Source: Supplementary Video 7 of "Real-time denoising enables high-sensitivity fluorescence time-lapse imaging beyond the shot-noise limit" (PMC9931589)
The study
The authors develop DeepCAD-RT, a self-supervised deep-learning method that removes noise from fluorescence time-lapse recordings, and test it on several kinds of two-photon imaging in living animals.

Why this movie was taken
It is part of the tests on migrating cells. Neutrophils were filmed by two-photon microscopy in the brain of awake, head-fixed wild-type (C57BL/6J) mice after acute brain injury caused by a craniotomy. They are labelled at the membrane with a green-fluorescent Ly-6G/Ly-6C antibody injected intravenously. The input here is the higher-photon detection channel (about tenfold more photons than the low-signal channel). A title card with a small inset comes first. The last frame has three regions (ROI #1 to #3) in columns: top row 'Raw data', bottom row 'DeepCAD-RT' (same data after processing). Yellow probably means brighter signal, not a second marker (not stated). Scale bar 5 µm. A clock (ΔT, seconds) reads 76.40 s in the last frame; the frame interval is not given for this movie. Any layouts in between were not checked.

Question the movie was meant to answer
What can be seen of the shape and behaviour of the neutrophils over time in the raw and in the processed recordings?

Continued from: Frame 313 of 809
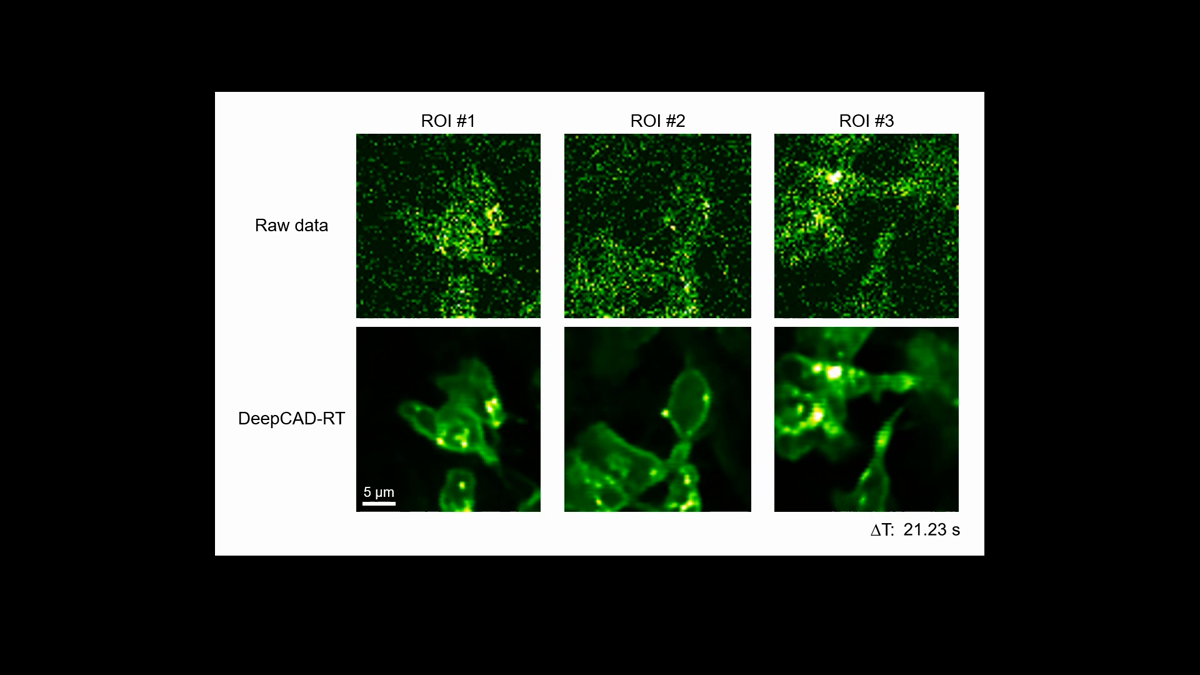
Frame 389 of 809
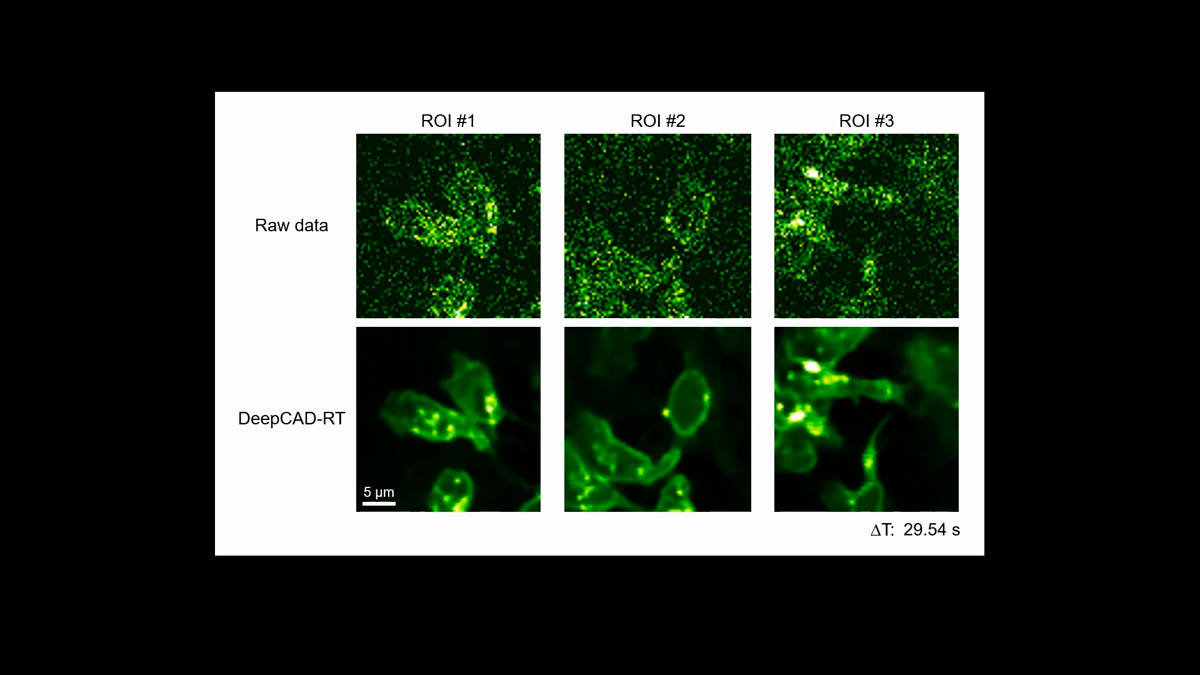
The neutrophils in region 1 keep advancing on one side. The left lobe widens steadily and extends about 3 µm in 8 s, with bright internal spots now spread along it, probably as actin growth pushes the front and cell contents follow. A cleft deepens between this body and the upper one, so the mass is probably two or more touching cells. Two faint threads leave the opposite side, one from the lower stub and one from the upper body, and are candidate retraction fibres; raw photons follow them only weakly.

In region 3 the thread persists at about 8 µm without lengthening. Its tip and the bead both move by about 4 µm, and the thread swings more upright. Neighbouring processes shift as well, which suggests shared tissue drift or movement of both ends rather than a tip held on a fixed anchor. Tether growth is not shown.

In region 2 the lower cells draw apart, leaving a slender arm reaching toward the almost unchanged upper cell, probably as local contraction or withdrawal exposes the contact.

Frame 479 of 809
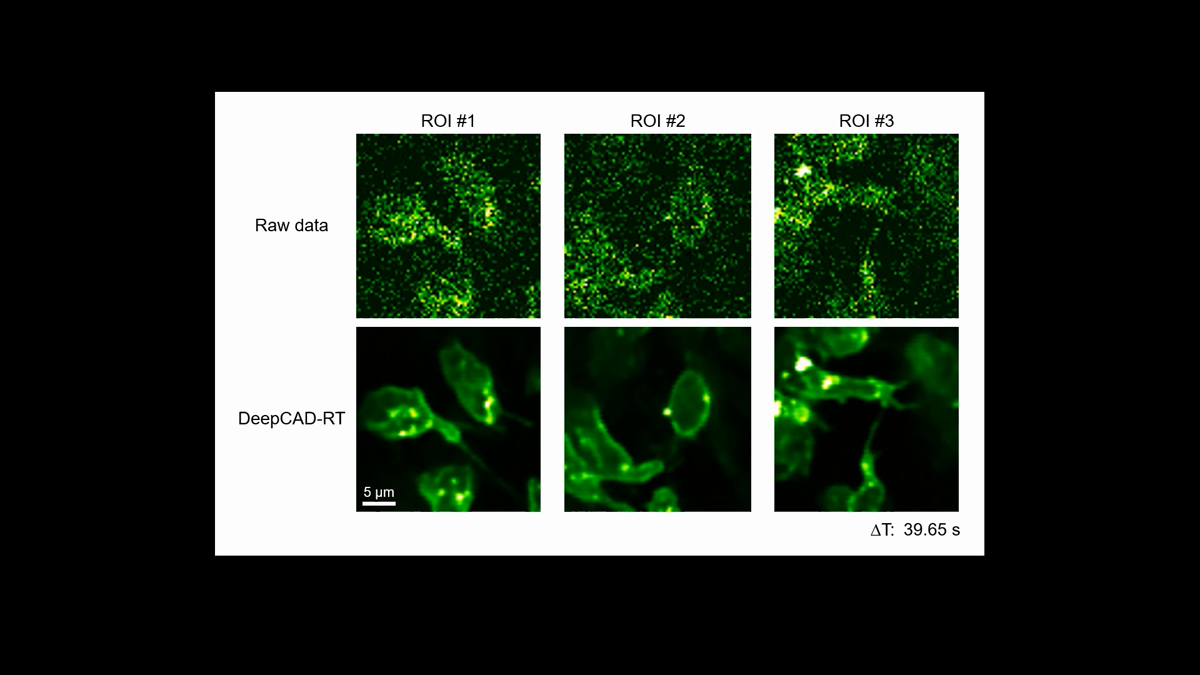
The two neutrophils in region 1 finish separating by about 33 s, which supports reading the mass as two cells. The left cell's front advances about 3 µm in 10 s, while its rear narrows into a stalk that moves the same way, trailing a long thread. This is now the strongest retraction-fibre candidate: actin growth is probably advancing the front, myosin II squeezing the rear, and membrane still held behind drawing out. The upper cell keeps its bright spots at its narrow end, beside a shorter thread, suggesting a similarly oriented rear. The raw data show the stalk clearly and the long thread faintly, best near 35 s.

In region 3 the thread lengthens by about 1 µm and reaches the spiky tip of the neighbouring process, perhaps its anchor. Raw photons follow its course.

In region 2 the arm draws back about 3 µm and blunts while the upper cell stays steady. Only a very faint strand, barely above the surrounding haze, spans the gap, so the contact has either shrunk to a fine thread or nearly let go.

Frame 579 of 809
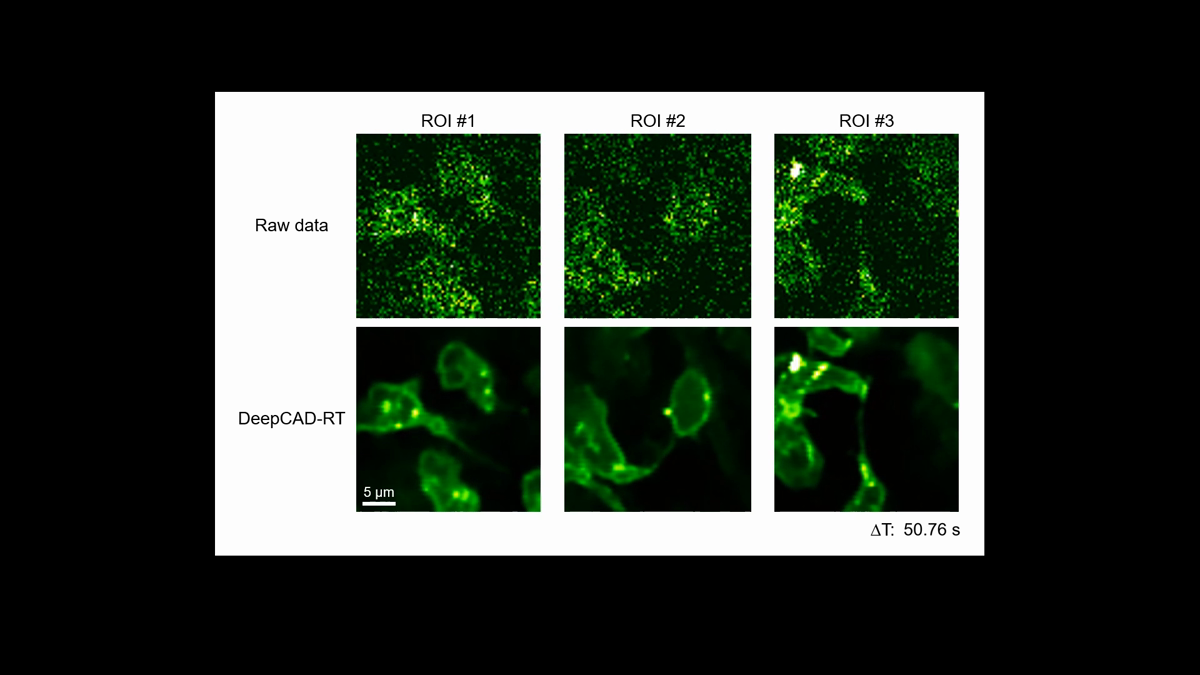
The region 2 neutrophils are joined by a fine thread that stands out from about 45 s and curves from the upper cell to the lower arm as that arm narrows to a point. Membrane probably stayed attached and drew into a tether between the cells, and raw photons line up along it.

In region 3 the upper cell's process shortens by several micrometres and loses its spiky tip, most clearly after about 45 s. The thread's upper end follows it and the thread lengthens, while the bead below hardly moves. It therefore seems anchored to that cell and stretched by its withdrawal, rather than simply trailing a crawling rear. Raw photons show the shortening and parts of the thread.

In region 1 the left cell's stalk keeps following the body, and its long thread still trails behind, with its far end drawn in toward the cell. That suggests the far end is no longer firmly held, or has partly left the plane. The upper cell's shorter thread also persists. The lower cell pushes out a rounded lobe, probably by actin growth.

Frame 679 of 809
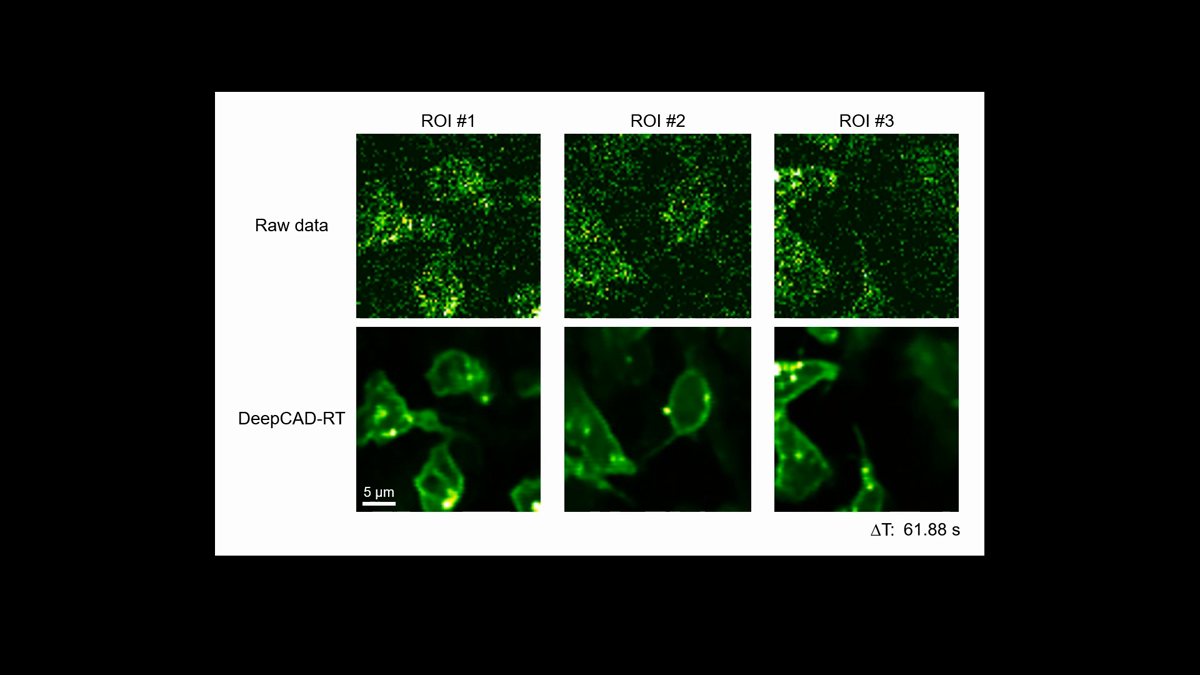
The tether in region 3 snaps along its own length. It thins in its upper third and parts between 54.6 and 55.0 s, leaving a short stub on the upper neutrophil and a spike of about 8 µm above the bead, roughly two-thirds of the former length. The membrane strand itself probably failed, rather than its attachment, although a segment leaving the plane could look similar. The spike hardly recoils, while the stub is drawn back toward its cell over about 6 s. Raw photons vanish from the gap at the same time. The upper cell withdraws by some 4 to 5 µm, probably through myosin II contraction, which fits it stretching the tether. Just after the break a small labelled particle crosses the space between the cells at about 14 µm per second, far too fast for crawling, so it is probably carried in fluid.

In region 2 the lower arm retreats about 3 µm into a blunt corner while the thread straightens, suggesting it is pulled taut. It still appears attached, and raw photons follow it.

In region 1 the upper cell rounds up. The lower cell's lobe narrows and meets the left cell's stalk, at least in projection, from about 58 s. The left cell's thread curls into a hook around that tip and fades, so its far end has probably lost its hold.

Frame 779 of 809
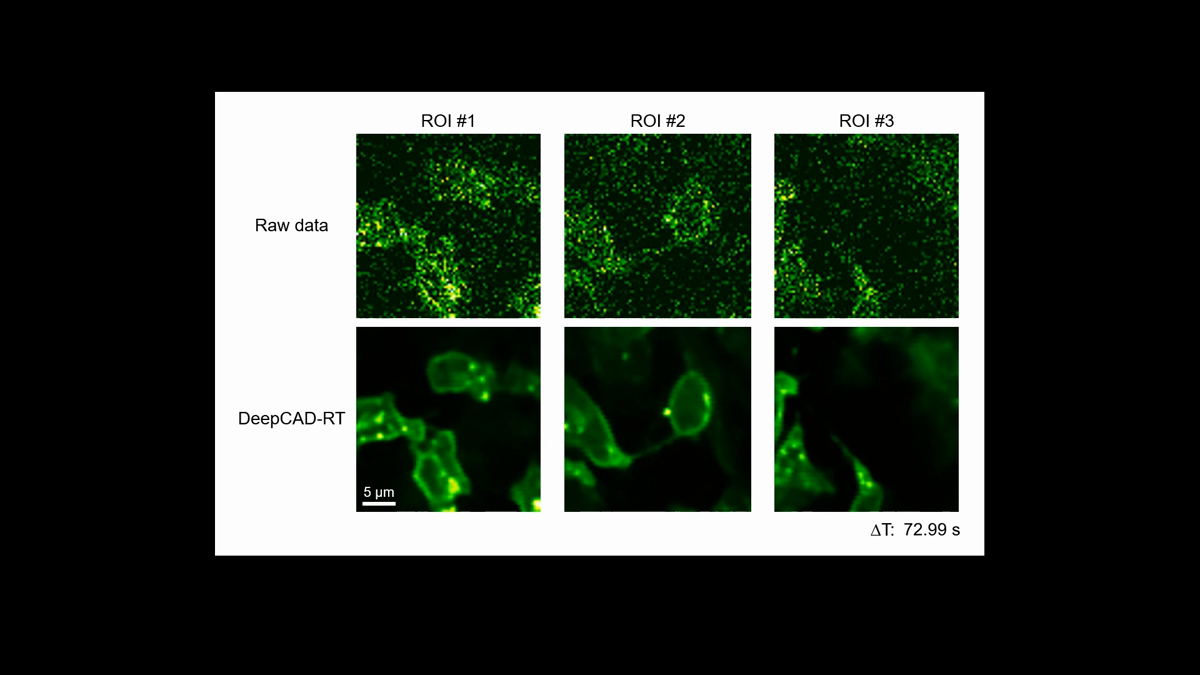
The tether between the two neutrophils in region 2 survives the interval, and the raw data support it most clearly near its end: at 73 s photons line up along its course between the cells. The lower cell's blunt corner tapers smoothly into it, as expected if a persistent attachment is pulling membrane out while the cell body shifts. The upper cell stays nearly still, so the pull probably comes mostly from the lower one.

In region 3 the broken tether persists as a spike that leans over rather than being reabsorbed, so recoil has largely stopped. Its raw trace is clear near 69 s. The upper cell withdraws about another 6 µm and separates from its lower neighbour, which becomes pointed, probably through myosin II contraction.

In region 1 the left cell's trailing thread is gone by about 63 s, in both recordings. The lower cell's narrow process withdraws by about 64 s, then a broader front, probably actin-driven, reaches the left cell by 71 s, and both recordings show them abutting, although overlap in depth could mimic contact. Between about 63 and 71 s a small labelled particle drifts some 25 µm past these cells at about 4 µm per second. It is plain in the raw data and is probably a free fragment or aggregate moved by fluid, since no neutrophil here moves at such a speed.

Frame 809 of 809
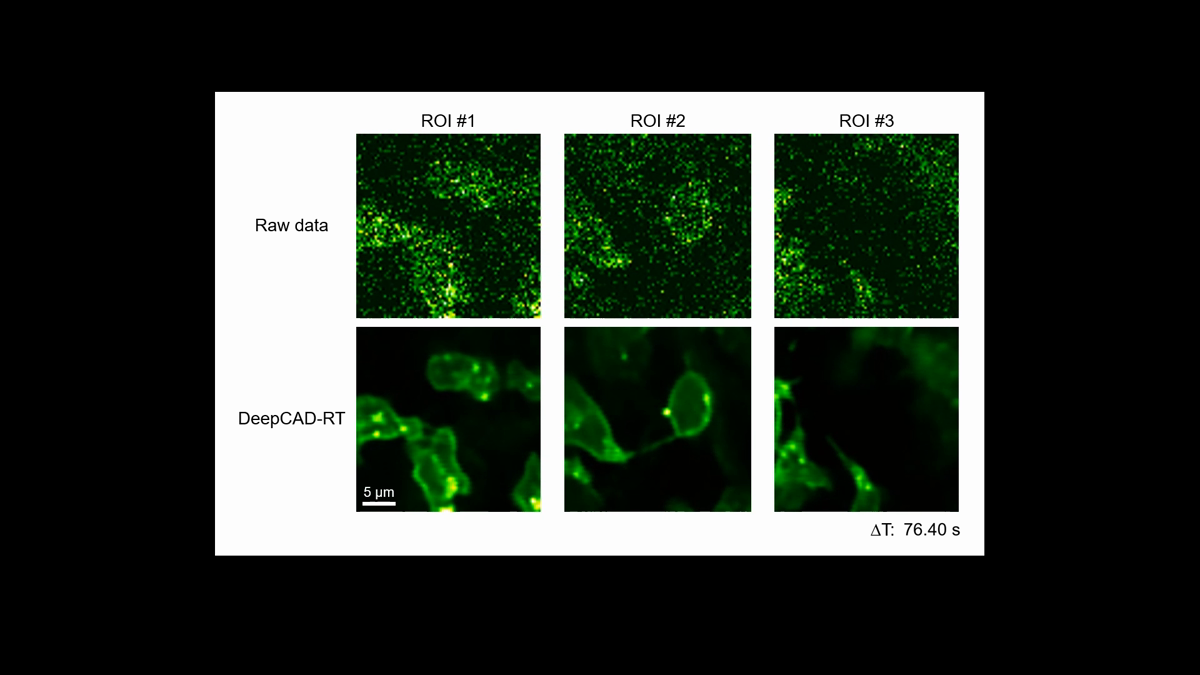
The neutrophils change little in these last 3.4 s, so attachments outlast the faster reshaping of the cell bodies. In region 2 the tether still spans the gap to the steady upper cell and its edge spot. The last raw frame alone is too sparse to show it well, but photons added over the final two seconds follow its course.

In region 3 the broken tether keeps its length of about 8 µm as a leaning spike, while the cell below it looks narrower. The upper cell thins and bears a fine spike at its top, probably a small protrusion or membrane left by its withdrawal. In region 1 the lower and left cells still abut, and the upper cell's spots rearrange slightly, through vesicle movement or membrane folding.

Overall, the movie shows bodies reshaping over seconds and threads stretching, persisting or breaking. At least two threads linked neighbouring cells, so they are better called intercellular tethers than proven retraction fibres; the trailing thread in region 1 was the stronger candidate.

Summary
Neutrophils recruited to injured brain crawl by coupling actin growth at a front to myosin II contraction at the rear (rear contraction in neutrophils: PMC3808352). Membrane that stays attached as a body pulls away can be drawn into a thread. That machinery is known from other work; here the antibody shows only membrane.

The crowded cells reshape within seconds. In region 3 a contact breaks by about 3.4 s, and a thread has formed by about 14 s. It keeps a length of about 8 µm until the upper cell's withdrawal stretches it, and it snaps in its upper third between 54.6 and 55.0 s, leaving a stub on one cell and a spike on the other. In region 1 two cells separate by about 33 s. The left one crawls on, trailing a stalk and a long thread, which lasts until it curls and is lost by about 63 s. A third cell meets the left cell's stalk from about 58 s, draws back, and abuts it again by 71 s, at least in projection. In region 2 a lower cell draws away from a steady upper one, but a tether, clear from about 45 s, still joins them at 76.4 s.

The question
The movie answers it largely. In the processed recordings, rims, internal spots, lobes, stalks and threads can be followed (frames 237, 479, 579, 679 and 809). The raw recordings confirm the bodies, larger processes and main movements. By eye they show threads only intermittently, but photons along the region 3 thread exceed those beside it from about 14 s until it breaks, and they vanish from the gap afterwards. The region 2 tether and the region 1 thread also stand out in many raw frames, or once about two seconds of photons are added. The threads and the break are therefore probably real, while exact edges and fast changes rest more on processing.

The title inset closely resembles region 1 near frame 479, so its arrowheads probably mark those trailing threads. They are the best retraction-fibre candidates, but no substrate attachment is visible. Without a cleaner reference, some smoothing by the processing cannot be excluded.

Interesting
Threads joined neighbouring neutrophils in regions 2 and 3. They could be adhesive tethers left by separating cells, and might transmit force or material. In neutrophils rolling under flow, membrane tethers do bear load (PMC4928115). I am fairly sure of the links, unsure of any function. Labelling neighbours differently, with volume imaging, would show whose membrane each contains; cutting one by laser would test tension.

After snapping, the region 3 tether kept about two-thirds of its length, some 8 µm, for the remaining 20 s. Internal actin, low tension or a second attachment may explain the lack of recoil. I am fairly confident in the persistence, since raw photons support it. An actin reporter and local laser cutting could separate these explanations.

The upper cell in region 2 stayed nearly still, its edge spot in place, while neighbours remodelled. It may be strongly adherent, inactive or dying; the spot could be clustered label or a fixed contact. The steadiness is clear, the cause speculative. Viability dye, a vessel marker, integrin blockade and longer imaging would help.

Small labelled particles crossed the dark spaces in regions 1 and 3 at about 4 and 14 µm per second, plainly in raw data too. Those spaces are therefore probably fluid-filled. Whether the particles are cell fragments, platelets or antibody aggregates is unknown; a platelet marker and a fluid tracer would tell.

